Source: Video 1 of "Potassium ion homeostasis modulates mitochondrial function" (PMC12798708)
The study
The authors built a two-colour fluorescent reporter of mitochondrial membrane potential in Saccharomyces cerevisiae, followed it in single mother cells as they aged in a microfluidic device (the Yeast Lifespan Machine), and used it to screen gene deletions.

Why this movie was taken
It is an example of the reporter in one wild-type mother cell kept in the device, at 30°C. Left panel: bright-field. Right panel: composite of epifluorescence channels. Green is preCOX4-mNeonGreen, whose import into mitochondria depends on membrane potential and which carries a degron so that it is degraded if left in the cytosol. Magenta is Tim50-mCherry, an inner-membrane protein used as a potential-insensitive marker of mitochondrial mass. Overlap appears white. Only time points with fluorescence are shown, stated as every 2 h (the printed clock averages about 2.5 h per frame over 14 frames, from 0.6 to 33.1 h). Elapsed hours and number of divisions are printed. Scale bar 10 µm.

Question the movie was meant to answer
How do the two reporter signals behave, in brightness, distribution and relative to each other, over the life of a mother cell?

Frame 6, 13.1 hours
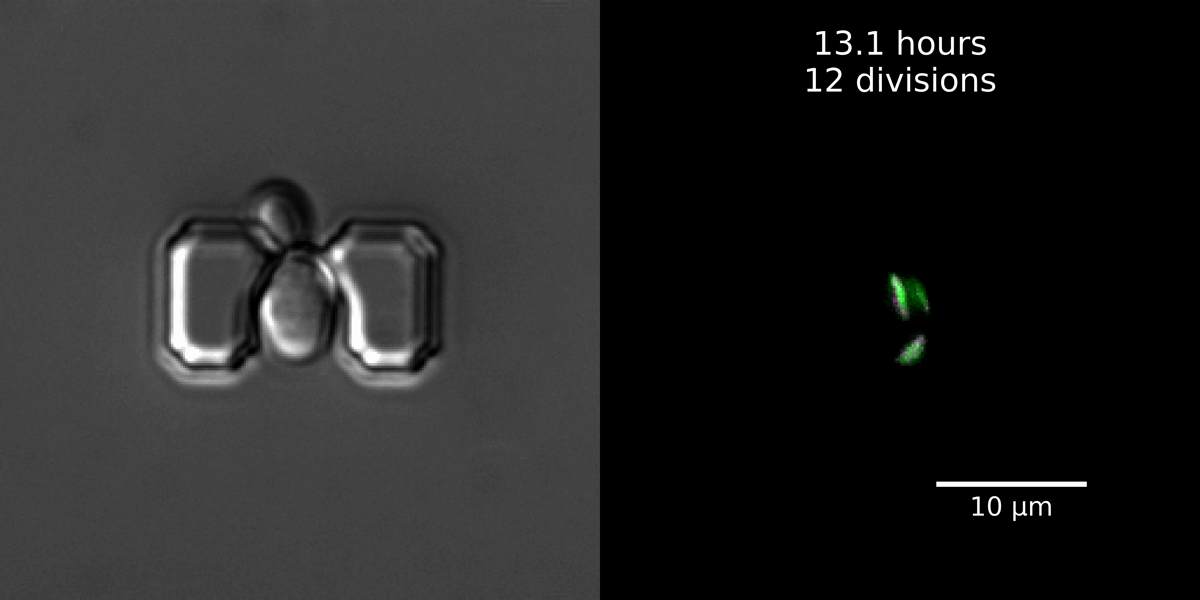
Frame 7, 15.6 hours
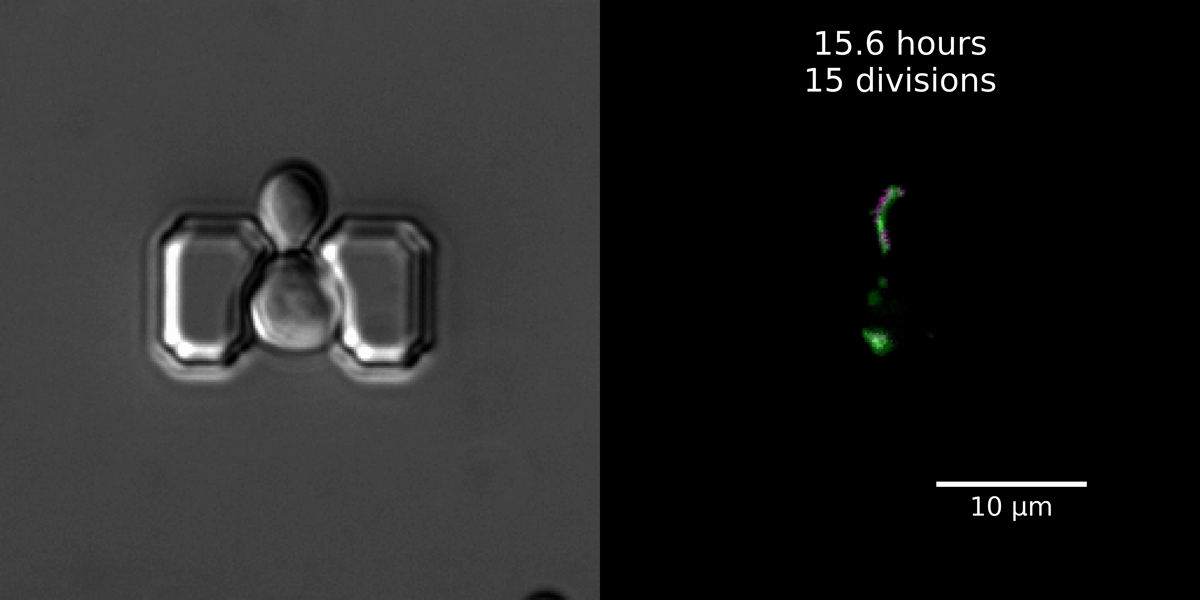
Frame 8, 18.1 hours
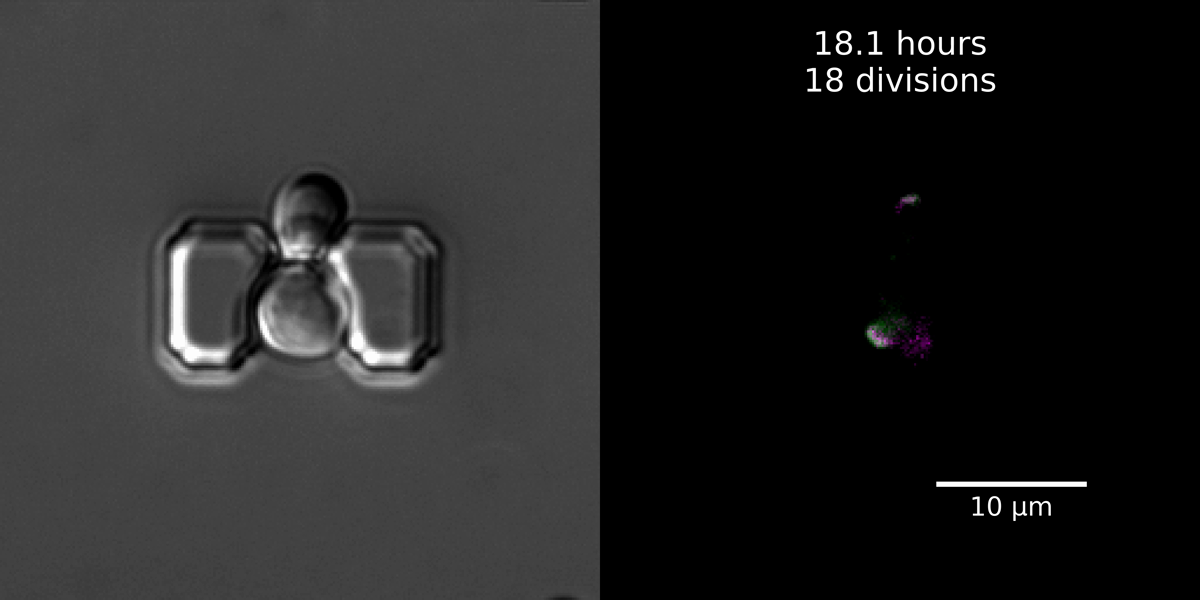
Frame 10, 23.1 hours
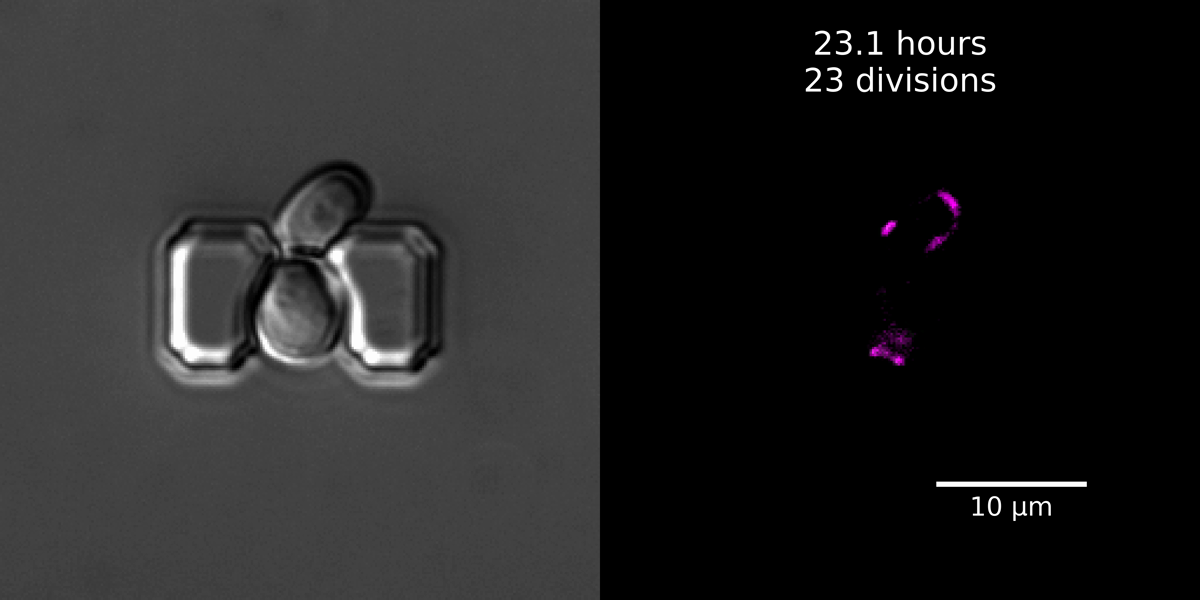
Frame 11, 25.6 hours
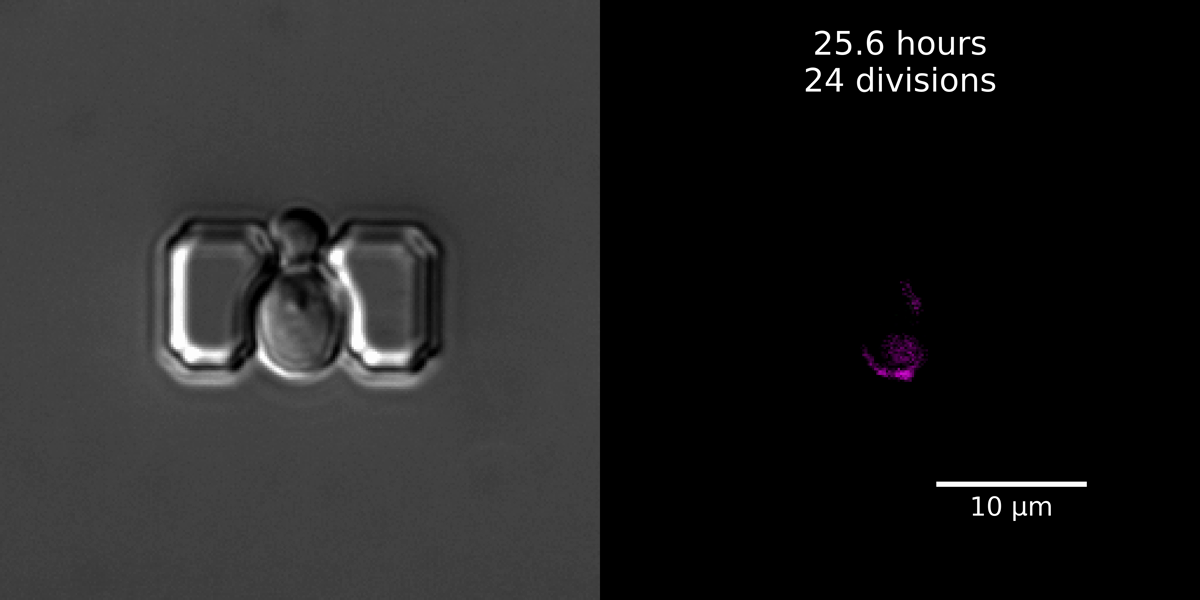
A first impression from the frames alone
Tim50 becomes brighter while preCOX4-mNeonGreen is lost, although Tim50 also needs potential-dependent import. Seen: Tim50 in the mother rises from 15.6 to 20.6 h, forming a bright far-end crescent, as mNeonGreen falls, and stays visible through several more divisions. Known: Tim50 itself enters by the presequence route, which needs some membrane potential. Inference: unless Tim50 is exceptionally stable or gathered into focus, some import continues. Potential may have dropped below what preCOX4 needs but not below what Tim50 needs, or preCOX4 may lose in competition or be degraded before import. Compensatory biogenesis or swelling of inner membrane is another possibility.

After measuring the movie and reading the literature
Mitochondrial mass marker outlasts potential marker, as published
In one ageing yeast mother cell the inner-membrane marker Tim50 brightens for two frames at the far end of the cell while the potential-sensitive marker disappears, but the rise starts from an unusually dim frame, and the paper and its peer-review file already cover both the contrast and the import question it raises.

What cannot be tested comes first: this is one cell, there is no other movie, and nothing in the images separates old from new Tim50 or measures potential directly.

Seen: between 15.6 and 20.6 h the mother's Tim50 signal rises (20.9k, 80.2k, 135.4k) while mNeonGreen falls (74.8k, 59.3k, 36.3k), and in frame 9 the red forms a crescent at the pole away from the neck. The observation is there, over two frame steps.

It is not an age-related gain. Frame 7 is a trough with 71% of visible red in a large bud; mother plus bud rises 1.9-fold to frame 9 and 2.4-fold to frame 10. The first two frames are brighter, and saturated. Over all frames the trend is, if anything, downward (Spearman -0.49, p=0.08), with changes of 1.7-fold or more in 11 of 13 steps. Bud stage is only part of the reason: mother share predicts mother brightness weakly (0.38, p=0.18), and budless frame 12 is dim. Focus, clipping (Fig. 1B shows haze that the movie hides) and a modest real rise remain. Across about 12,000 cells the paper plots Tim50 as nearly flat and mNeonGreen as falling; TIM50 transcript is unchanged at 24 h. Tim50 is not immovable: it rises with low potassium, together with mNeonGreen. Anchorage at the mother tip is known.

Inferred: some Tim50 import probably continues, mainly because dividing cells need this route. The movie supports it only weakly. At 23.1 h the bud holds 94k red and almost no green, but a dilution argument over nine divisions depends on export: 0.3% of old Tim50 would remain at 47% export per division, 26% at 14%. That potential lies between the needs of preCOX4 and Tim50 is untested; faster loss of matrix mNeonGreen gives the same pictures.

The question is already in print. A referee objects that Tim50 import also depends on potential and that the contrast may reflect stability or dilution. The authors reply that Tim50 is stable and virtually constant, and that they have not directly tested why mNeonGreen is lost faster. Tim50 was earlier found excluded from age-associated mitochondria-derived compartments.

A side point: Fig. 1B labels what appears to be this frame 17.4 h and 18 divisions, the movie 20.6 h and 21 divisions (matched by eye).

Conclusion: a real, short-lived brightening in one cell, within its own frame-to-frame variation, inside a contrast that the source already shows and debates.

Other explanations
1. Different potential thresholds for preCOX4 and Tim50: compatible with red-dominated mitochondria in frames 10-13, but untested; differing stability gives the same images. About 0.25 as a contributor.
2. Different turnover: authors state they have not tested this directly but believe matrix proteases turn over mNeonGreen while Tim50 is stable; the reporter lags TMRM. About 0.6 as a contributor; untested here.
3. Only old Tim50 retained, no new import: over nine divisions (15 to 24), per-division export of 47% (mean of the bud shares 0.71, 0.14, 0.55 in frames 7, 8, 10) would leave 0.3%, but at 14% export 26% would remain. So the movie alone does not exclude retention with low export. Against it: the 94k red in the frame 10 bud. About 0.15.
4. Compensatory biogenesis or swelling: for, mother+bud rise of 1.9-2.4x; against, unchanged TIM50 mRNA, nearly flat population signal, no trend over life. About 0.15.
5. Vacuolar mCherry or out-of-focus mitochondria: a grainy red-only disc in frames 8 and 10-12, not resolved; does not explain the crescent, and Tim50 was excluded from MDC-dependent vacuolar degradation.
6. Display and bleaching: black floor and saturation exaggerate the change; bleaching cannot give a rise. Frame-by-frame rescaling cannot be tested from the video.

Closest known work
Nearest: PMC12798708, the source (opened, with review history): same contrast, same cell, same objection about Tim50 import; differs in reporting Tim50 as near constant. What is left as new is only the untested threshold idea.
PMC4889329 (opened, Tim50 passages): Tim50 excluded from mitochondria-derived compartments in young and middle-aged cells; no preCOX4 comparison in those passages.
PMC4742906 (opened, passages): mitochondria anchored at the mother tip through Mfb1; same place, but that population is high-functioning, whereas here green is lost.
PMC10783438 (opened, passages): mitochondrial masses at mother and bud poles; not about ageing reporters.
PMC8346121 (opened, passages): review; translocation through TIM complexes requires potential.
PMC10538663 (search abstract only): dysfunctional mitochondria retained in the mother.
Hughes and Gottschling 2012, cited by the source for Tim50 in aged cells lacking potential, was not read; the id tried from memory was not in the open collection.

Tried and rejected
Bud stage as the full explanation: share of red in the mother against mother red gave Spearman 0.38, p=0.18 (14 frames) and 0.47, p=0.20 (frames 5-13), so it was reduced to a partial cause. Age trend in Tim50: none upward. Movie-only proof of continued import by dilution: fails at low export (26% left at 14% export), so it was narrowed. Saturation or red bleaching as cause of the rise: frames 7 and 8 are unsaturated, and bleaching goes the other way. Neck-cut position: no material change in frames 7-10. Crescent as a new late structure: pole share was already high in frames 2, 4 and 7. Late green signal: at the compression floor, not interpreted. Searches for direct comparison of Tim50 and preCOX4 thresholds or old and new Tim50 in ageing mothers, and for mitochondrial content in old mothers: nothing closer in titles and openings.

